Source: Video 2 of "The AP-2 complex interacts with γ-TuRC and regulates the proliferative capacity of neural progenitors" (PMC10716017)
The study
The authors culture primary neural progenitor cells (NPCs) from the embryonic mouse forebrain (about E12.5), delete the µ subunit of the endocytic adaptor complex AP-2 with tamoxifen, and test what AP-2 does in these dividing cells, including at the centrosome and its microtubules.

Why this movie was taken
It gives live examples for the analysis of microtubule growth. The cells are at day 3 in culture and express EB3-tdTomato (red), which tracks the growing plus ends of microtubules, and γ-tubulin tagged with GFP (green), used to mark the centrosome. Two panels play side by side: an AP-2µ knockout cell on the left (labelled KO) and a control cell on the right (labelled WT; in this culture system, WT means treated with ethanol instead of tamoxifen). Widefield fluorescence, one frame per second for about 20 s; the printed clock runs from 0 to 19 sec. Scale bars 10 µm.

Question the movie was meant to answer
Where do growing microtubule ends appear and how do they move relative to the γ-tubulin-marked centrosome, in cells with and without AP-2µ?

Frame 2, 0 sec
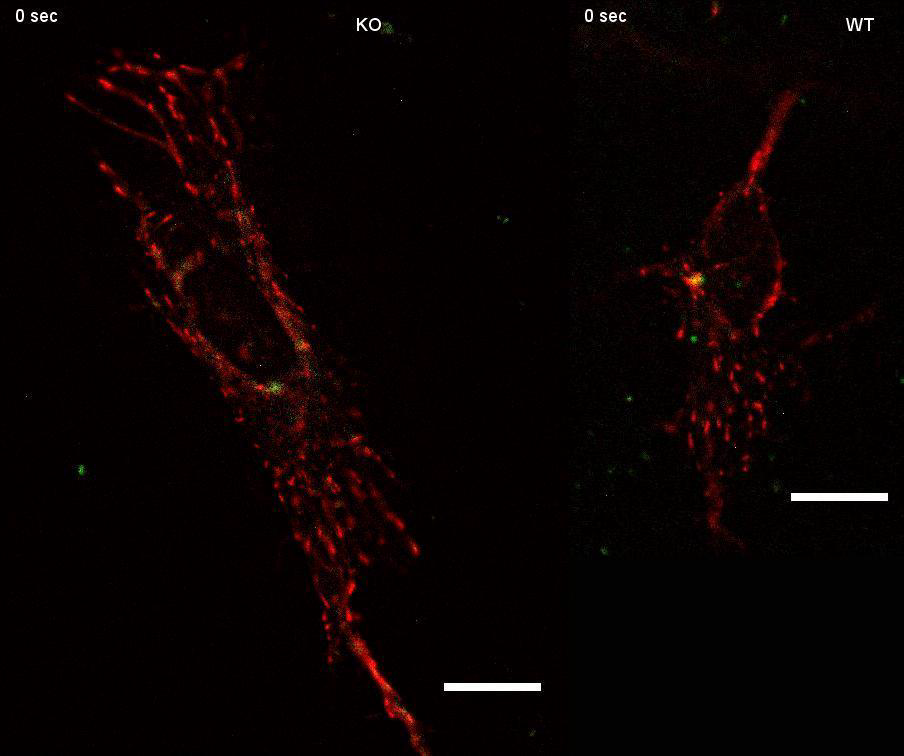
These neural progenitors are building microtubules, the tracks that carry cargo, shape their processes and, in mitosis, form the spindle. In cycling animal cells, γ-tubulin ring complexes at the centrosome nucleate many microtubules, whose plus ends grow outward; the Golgi and existing microtubules can also seed them. EB3 recognises the freshly added tubulin cap and falls off as the lattice ages, so each EB3-tdTomato comet marks an end that is growing, not a whole microtubule. AP-2 is best known for recruiting clathrin and cargo at the plasma membrane; the experiment asks whether losing its µ subunit also changes where microtubules start and how they grow.

Both cells are actively polymerising. In the control, EB3 concentrates around a compact γ-tubulin spot beside the nucleus, as expected of an active nucleating centre, and separate short comets fill the cytoplasm leading into one process. The knockout cell, larger and more elongated, also has many comets, in the cytoplasm at both ends and along the nucleus. Its γ-tubulin spot at the nuclear edge is fainter and lacks a comparable EB3 focus, and some EB3 streaks toward one end are long, perhaps because EB3 also decorates the lattice there. Weaker centrosomal nucleation is possible, but expression level or focus could contribute, and one frame cannot show growth direction.

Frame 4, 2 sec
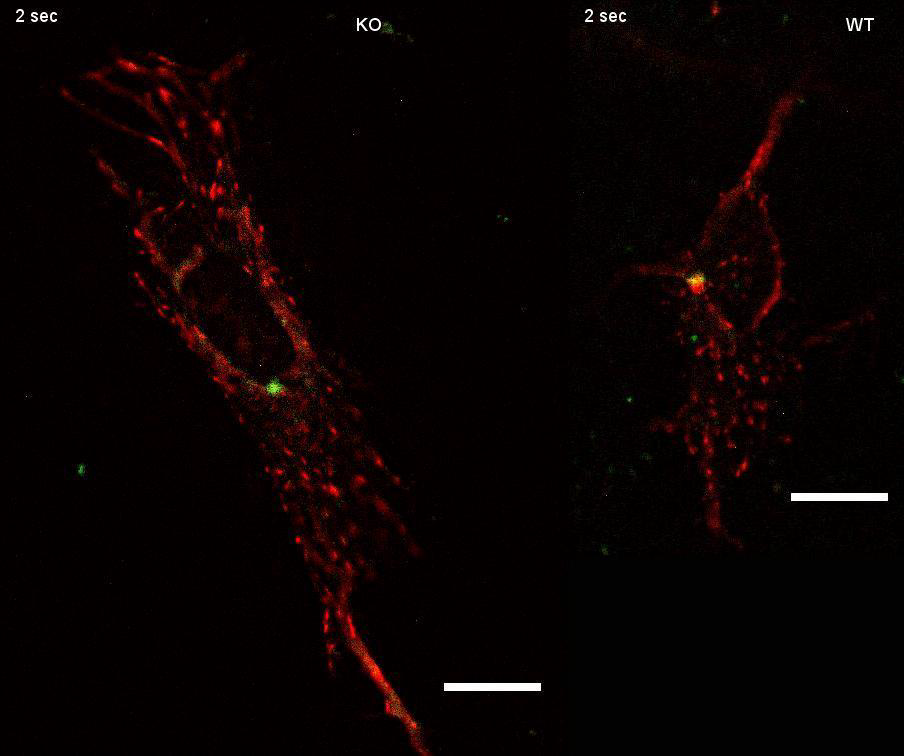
Microtubule ends are turning over within seconds in both cells: the comet pattern rearranges while the cell outlines and centrosomes hold still, so the comets are probably plus ends growing through stationary arrays. The control's 1 s image is an exact repeat of 0 s, so its turnover first shows at 2 s. In the knockout, comets at the tips of the broad end and along the margin near the thin process edge outward by about 1 µm or less. A bright comet at the opposite margin fades, as EB3 does when an end pauses or starts to shrink, though it could also have left focus.

The control keeps its EB3 focus on γ-tubulin, consistent with repeated nucleation there. Small EB3 spots now lie over its nucleus, probably ends growing across the nuclear surface, perhaps made more visible by a focus shift. In the knockout, an EB3 streak on one side of the γ-tubulin spot is gone by 2 s, and a small EB3 spot has appeared at the edge facing the thin process. This could be an end starting there or one passing by, and it is much weaker than the control's focus.

The knockout's γ-tubulin spot is now bright and compact, so its earlier faintness is not good evidence of γ-tubulin loss.

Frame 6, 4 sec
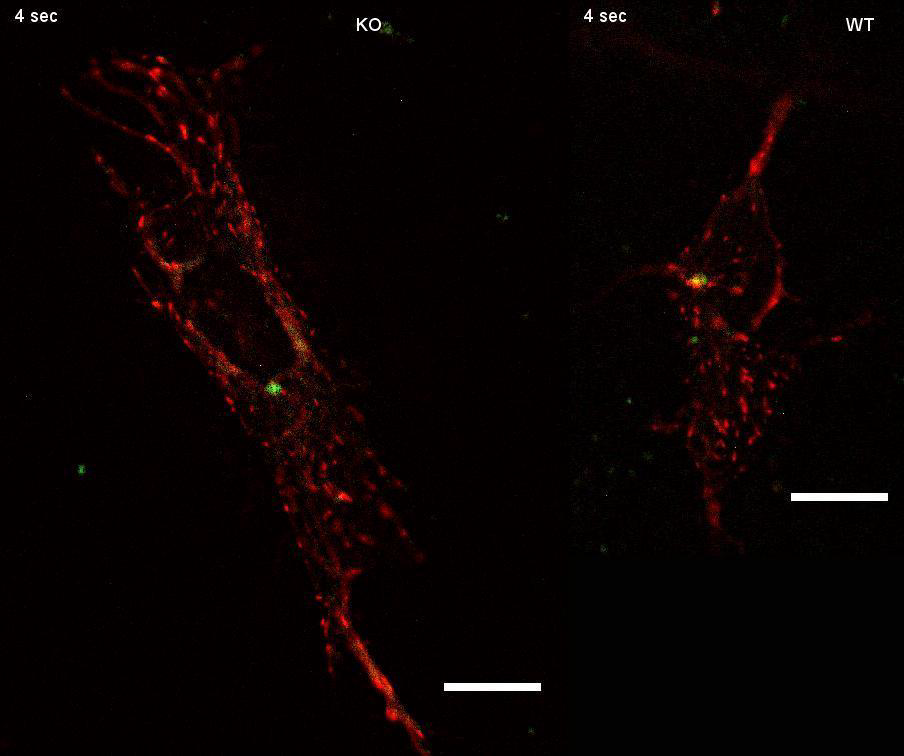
Microtubule ends keep starting and growing in both cells, and the control now behaves more like a radial array. Its EB3 signal on γ-tubulin drops from a large bright patch to a smaller one, while separate comets appear close around it and over the nucleus. This fits a batch of new plus ends growing away from the centrosome, although one-second sampling leaves individual origins uncertain and a focus change could contribute. A comet in the thin side process advances outward by roughly half a micrometre in the last second, a plausible growth speed.

In the knockout, comets still reshuffle along both nuclear margins and at the two cell ends, so AP-2µ loss has not stopped polymerisation. Its γ-tubulin spot stays put with only a small EB3 spot beside it, which weakly supports less centrosomal nucleation; other ends may grow from the Golgi or existing microtubules. The EB3-rich rim around a dark rounded area beside the nucleus changes shape, perhaps as a vacuole or nuclear lobe shifts.

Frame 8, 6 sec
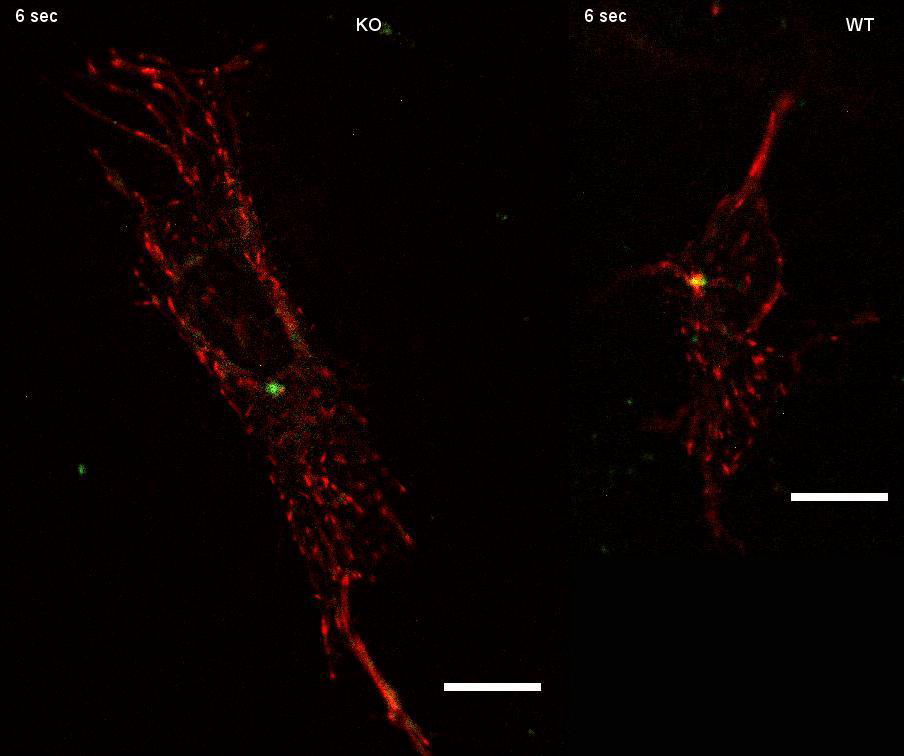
The control centrosome keeps acting as a microtubule-growth centre: its EB3 focus brightens again on γ-tubulin after shrinking, as expected if new plus ends keep forming there. Its γ-tubulin brightens too, so focus may contribute. Meanwhile, comets in the broad cytoplasm beyond the nucleus line up as a fan pointing away from the centrosome, consistent with outward growth. In the thin side process, the comet that was advancing at 4 s lies about 0.7 µm farther out at 5 s, so its growth continued. The comet seen at 6 s is back near the earlier position and is probably a second end following the first.

In the knockout, polymerisation remains vigorous, with many short comets along the nuclear margins and the broad region toward the thin process. One at the outer margin edges outward by about half a micrometre in the last second. The γ-tubulin spot still gathers no comparable EB3 focus, only a small EB3 spot at its edge facing the thin process. This again hints at less centrosomal nucleation, though other sources could supply these ends.

The rim of the dark rounded area breaks up within a second and comets lie across the area. A focus shift is likelier than a moving nuclear lobe.

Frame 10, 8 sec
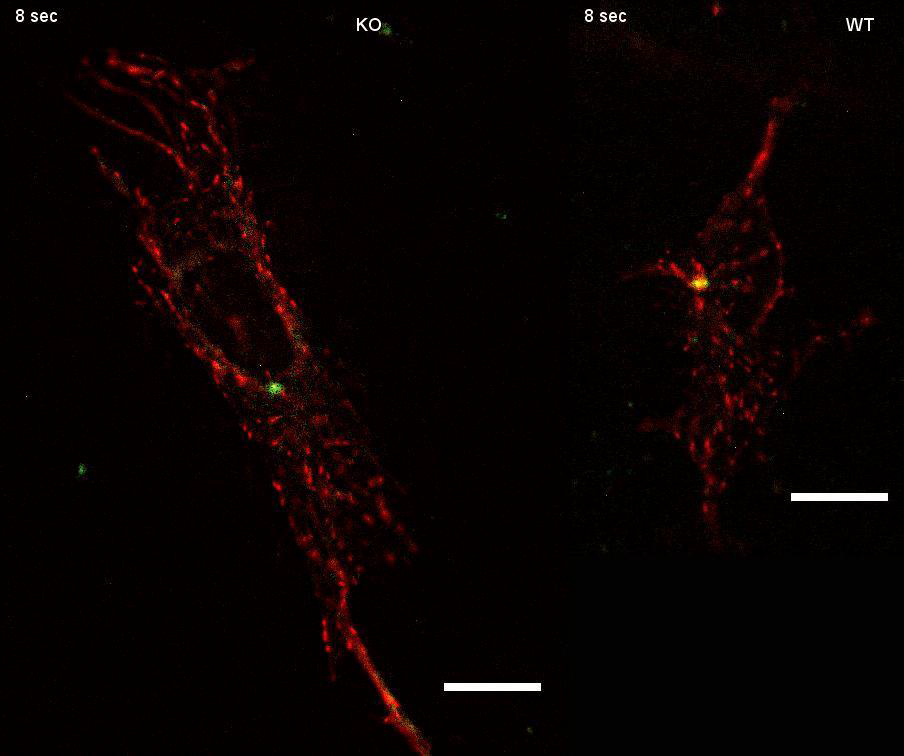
Microtubules in the knockout can still extend steadily. One comet near the outer margin of its broad region advances outward in two successive one-second steps, about 1 µm in total, then dims at 8 s. Roughly 0.5 µm/s is a plausible speed for EB3-tagged ends, and this supports the outward growth suggested at 6 s. The dimming could mean a pause near the cell edge or loss of focus.

The control's γ-tubulin spot holds its EB3 focus, now with short comets close around it and rows reaching across the nucleus and toward the neighbouring process. This strengthens the case for a radial, centrosome-fed array. In its thin side process, the following comet advances about 1 µm outward between 6 and 8 s, while the EB3 patch near the far end barely moves from 7 to 8 s. Plus ends therefore still grow out along this process.

The knockout's γ-tubulin spot has only tiny EB3 spots beside it, one again at the edge facing the thin process, so some centrosomal nucleation may persist. Just beyond it, several comets lie across the cell's long axis, including one roughly perpendicular to a line from the centrosome; such ends may come from other sites or from bent microtubules.

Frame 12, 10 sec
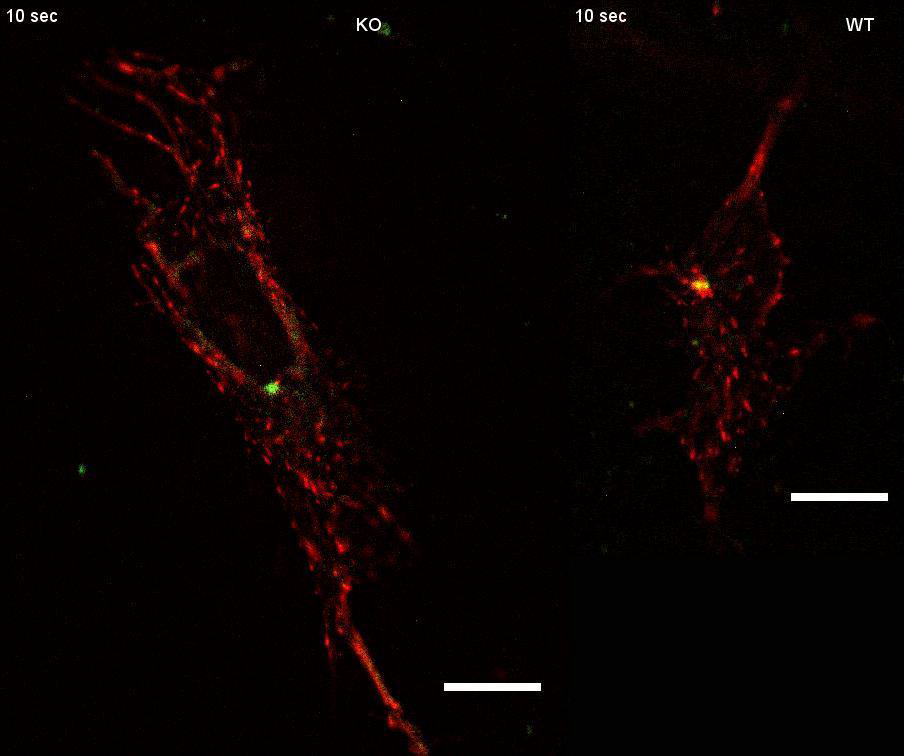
The knockout centrosome may still start some microtubules: a tiny EB3 spot overlaps its γ-tubulin at 9 s and sits at its nucleus-facing edge at 10 s, as a single plus end emerging there would. An end passing by is equally possible, and the centrosome still builds no sustained EB3 focus. Elsewhere this cell has many growing ends, with comets now in rows along the nuclear margin. At the end opposite the thin process, one comet advances well over 1 µm from 8 to 10 s along a long EB3 streak, toward its tip. The streak therefore carries plus ends growing outward. The crosswise comets just beyond the centrosome at 8 s are largely gone by 10 s, so that arrangement was brief and says little about a fixed alternative nucleation site. At the broad outer margin, the leading comet creeps on by about 0.3 µm, dims and is gone by 10 s, as when an end pauses or stops growing near the cell edge.

The control centrosome keeps its EB3 focus while short comets surround it like spokes at 9 s, further supporting repeated nucleation and outward growth. Farther out, elongated comets run lengthwise through the broad cytoplasm, in line with this array, while the thin side process shows no clear net extension.

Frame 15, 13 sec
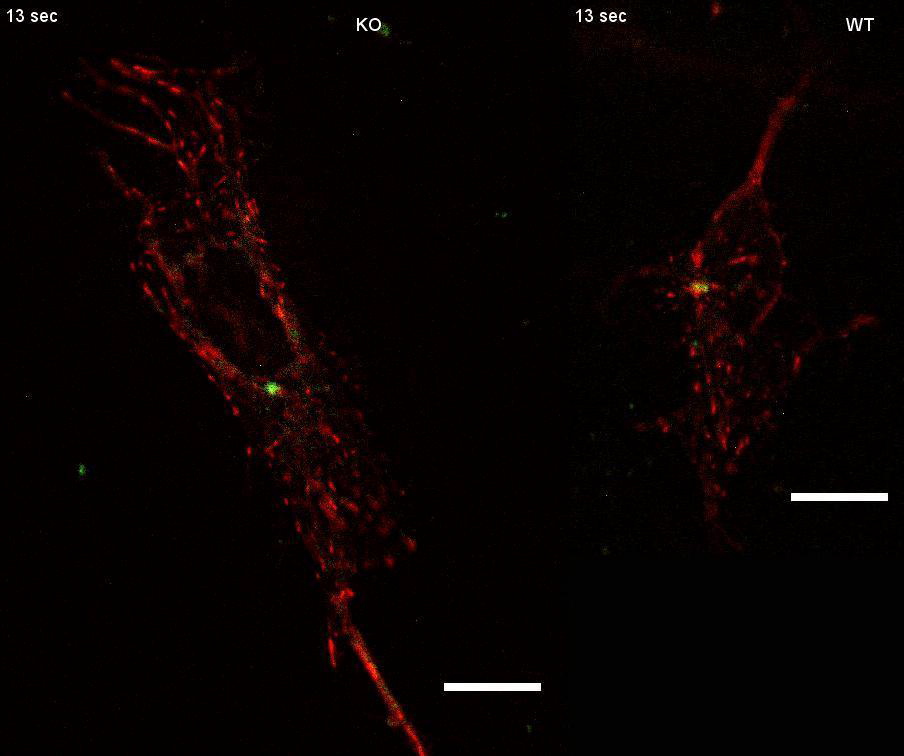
The knockout centrosome briefly gathers more EB3. EB3 on its γ-tubulin climbs through 11 s and peaks at 12 s, at about one and a half times its usual level, then falls by 13 s. Its γ-tubulin stays about equally bright from 11 to 12 s, so focus alone does not explain the rise. A short burst of nucleation would look like this, as would ends crossing the spot. Even at its peak it holds less EB3 than the control's focus does at its lowest in this interval, and a smaller spot lies at the edge facing the thin process.

The control centrosome loses part of its EB3 focus while growing ends surround it. EB3 sits bright on γ-tubulin at 10 and 11 s, then shrinks over the next two seconds as distinct comets appear close by and lie across the nucleus. One just outside the spot moves about 1 µm away from it between 11 and 13 s, showing outward growth next to the centrosome. New plus ends may be leaving faster than others replace them, but γ-tubulin also dims by about a third, so a small focus shift probably contributes.

Elsewhere in the knockout, comets stand out along both nuclear margins. One at the lateral margin toward the thin process gains about 1 µm over three seconds, while one on a long streak at the opposite end covers as much in two, so ends keep growing toward the periphery.

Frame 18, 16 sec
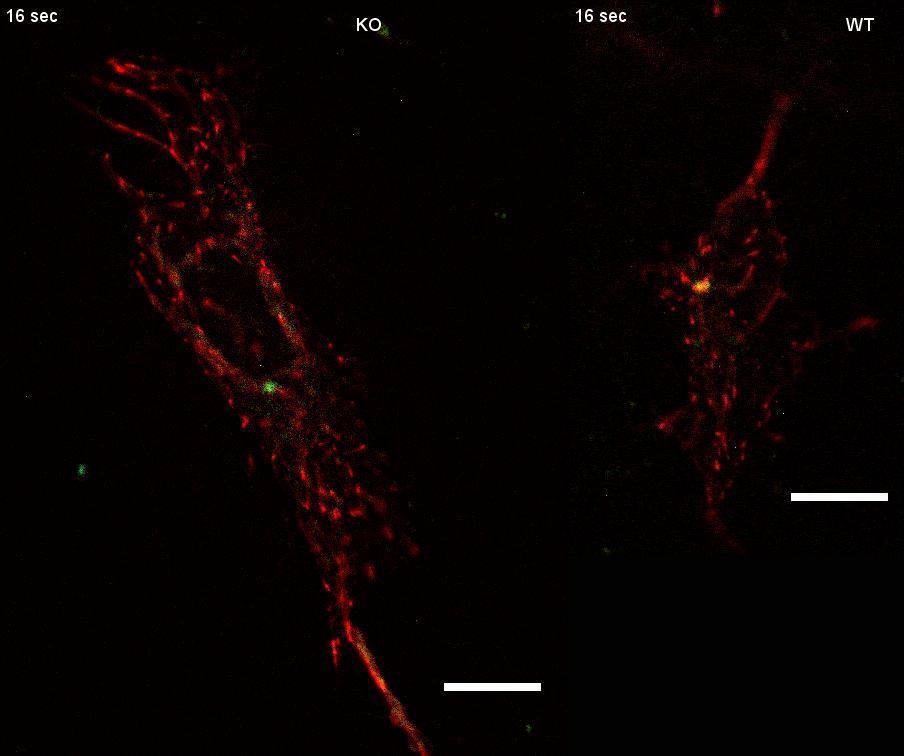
The control centrosome regains part of its EB3 focus, so the loss seen by 13 s was temporary. Comets radiate from γ-tubulin at 14 s, when EB3 on the spot is at its lowest. EB3 then builds up again by 15 s and holds at 16 s, still below its level at 10 s, while short comets surround it. This is the expected pattern if γ-tubulin complexes keep starting new microtubules as earlier plus ends grow away, although focus could also contribute to the brightness change.

The knockout centrosome gains no such focus over the same seconds; its EB3 settles back to a low level although γ-tubulin stays visible and comets remain abundant elsewhere. This cell therefore still polymerises well while holding little EB3 at its centrosome.

Growth continues in the knockout's periphery but varies from end to end. On one of the long streaks opposite the thin process, a comet advances about 1.7 µm toward the tip in three seconds, close to 0.6 µm/s. At the lateral margin near the thin process, another slows and gains about 0.7 µm. In a separate projection beside the streaks, a comet at the tip holds still from 14 to 16 s, as a paused end would, while another advances behind it. The edge may slow some ends, but growth has not stalled there.

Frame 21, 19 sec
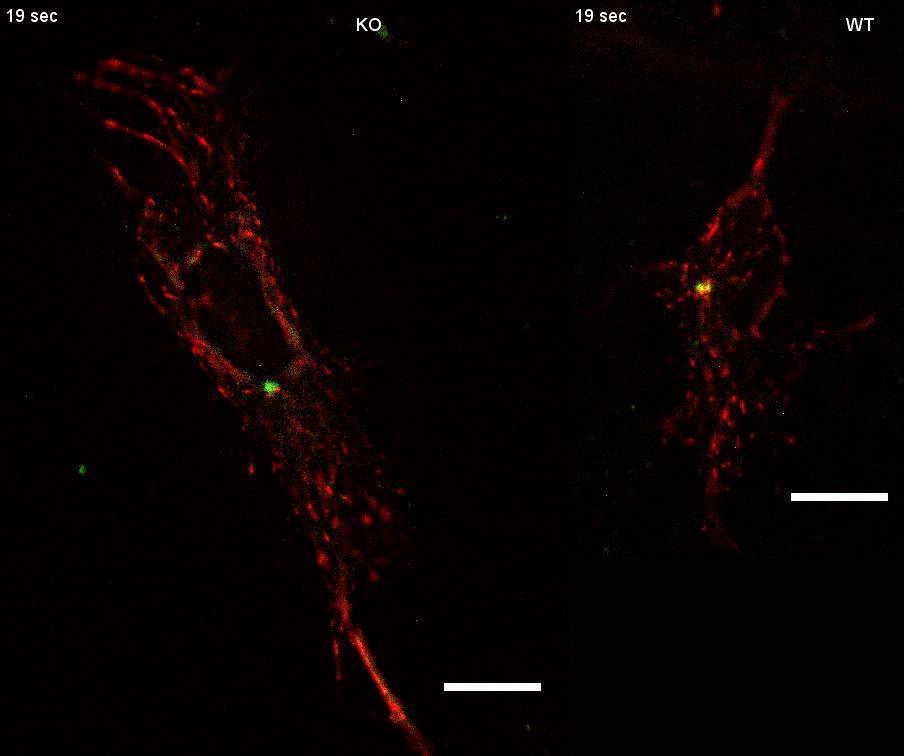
The control centrosome probably sends out more growing ends: its EB3 focus holds at 17 s, and its brightest part then shrinks by 19 s as short comets radiate from it. The total EB3 on the spot hardly changes, so new ends may be replacing those that leave. γ-tubulin stays bright, so loss of focus explains this small change less well than it did at 13 s. The pattern fits repeated nucleation followed by outward growth.

The knockout's γ-tubulin is also bright at 19 s, yet only a small EB3 spot touches its edge, again on the side facing the thin process. A spot recurring on the same side suggests that some ends start there, or that EB3 lingers there. Visible γ-tubulin without a comparable EB3 focus suggests weaker centrosomal nucleation or poorer anchoring of new microtubules, perhaps because the complexes are less active.

The knockout's periphery keeps growing. At the end opposite the thin process, comets move outward along the streaks toward their tips, and one advances about 1 µm into the separate projection beside them, whose tip comet has now faded. These streaks probably hold aligned microtubules along which plus ends grow outward. One cell per condition cannot establish that AP-2 loss causes these differences.

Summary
Microtubules in these progenitors turn over by plus-end growth. EB3 binds the new tip and is lost as the lattice ages, so comet patterns change within seconds while the cells barely change shape. In both cells most comets that can be followed for four frames or more move away from the centrosome, about four in five in the control (42 tracks) and 85% in the knockout (209 tracks), at typical speeds of about 0.4 µm/s. In the control, γ-tubulin marks a persistent growth centre whose EB3 focus waxes and wanes. It is strongest at 6–11 s and clearly weaker at 13–14 s, with smaller changes around 4 s and 19 s. Comets surround it, and one is seen moving away from its edge between 11 and 13 s. The AP-2µ knockout polymerises vigorously, with comets running outward along the margins, the nuclear edge and the streaks at one end. Its centrosome keeps compact γ-tubulin but holds on average only about two fifths of the control's EB3. A small EB3 spot recurs at the edge facing the thin process, and EB3 on γ-tubulin rises briefly at 10–12 s. The clearest difference is therefore EB3 on the centrosome itself, not the ability or direction of ends to grow.

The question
The movie answers partly. In the control, growing ends concentrate on and around γ-tubulin and many more lie farther out. In the knockout, ends appear along the nucleus and in the periphery, and γ-tubulin lacks a sustained EB3 focus. Outward movement predominates in both cells, so the knockout's array is also oriented away from its centrosome. The number of separate comets 1–3 µm from the centrosome is similar (roughly six per frame in each), so comet positions alone do not show that more ends start elsewhere. Crowding and one-second sampling hide most origins, especially close to γ-tubulin. The speeds overlap closely, and fast ends are hard to link at this sampling. The control's first second is a repeated image. One cell per condition, differing in size and shape, cannot show that AP-2µ loss causes any difference.

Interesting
The control's EB3 focus waxes and wanes over several seconds. Nucleation or release of new microtubules may come in bursts. Confidence is low, because EB3 and γ-tubulin brightness tend to rise and fall together, as a focus change would make them. Faster volumetric imaging of EB3 and γ-tubulin, with a third, stable centriole marker as a focus reference, would test it.

The knockout's γ-tubulin persists with much less EB3, yet EB3 rises there at 10–12 s and a small spot returns to the same edge. Recruitment of γ-tubulin may be separated from nucleating activity, with a little nucleation remaining, or new microtubules may be poorly retained. I am fairly sure of the mismatch in this cell, not of its cause. Regrowth after cold or nocodazole, with staining for CDK5RAP2 and ninein and AP-2µ re-expression, could separate these.

The knockout's long EB3 streaks carry repeated comets outward, one after another along the same line. They are probably aligned microtubules, with a steady glow between comets perhaps from EB3 on the lattice through overexpression. I am confident of the outward traffic of growing ends, but not of what makes the glow. Endogenously tagged EB3 with a lattice dye, and staining for stable tubulin, across many cells of both conditions, would help.

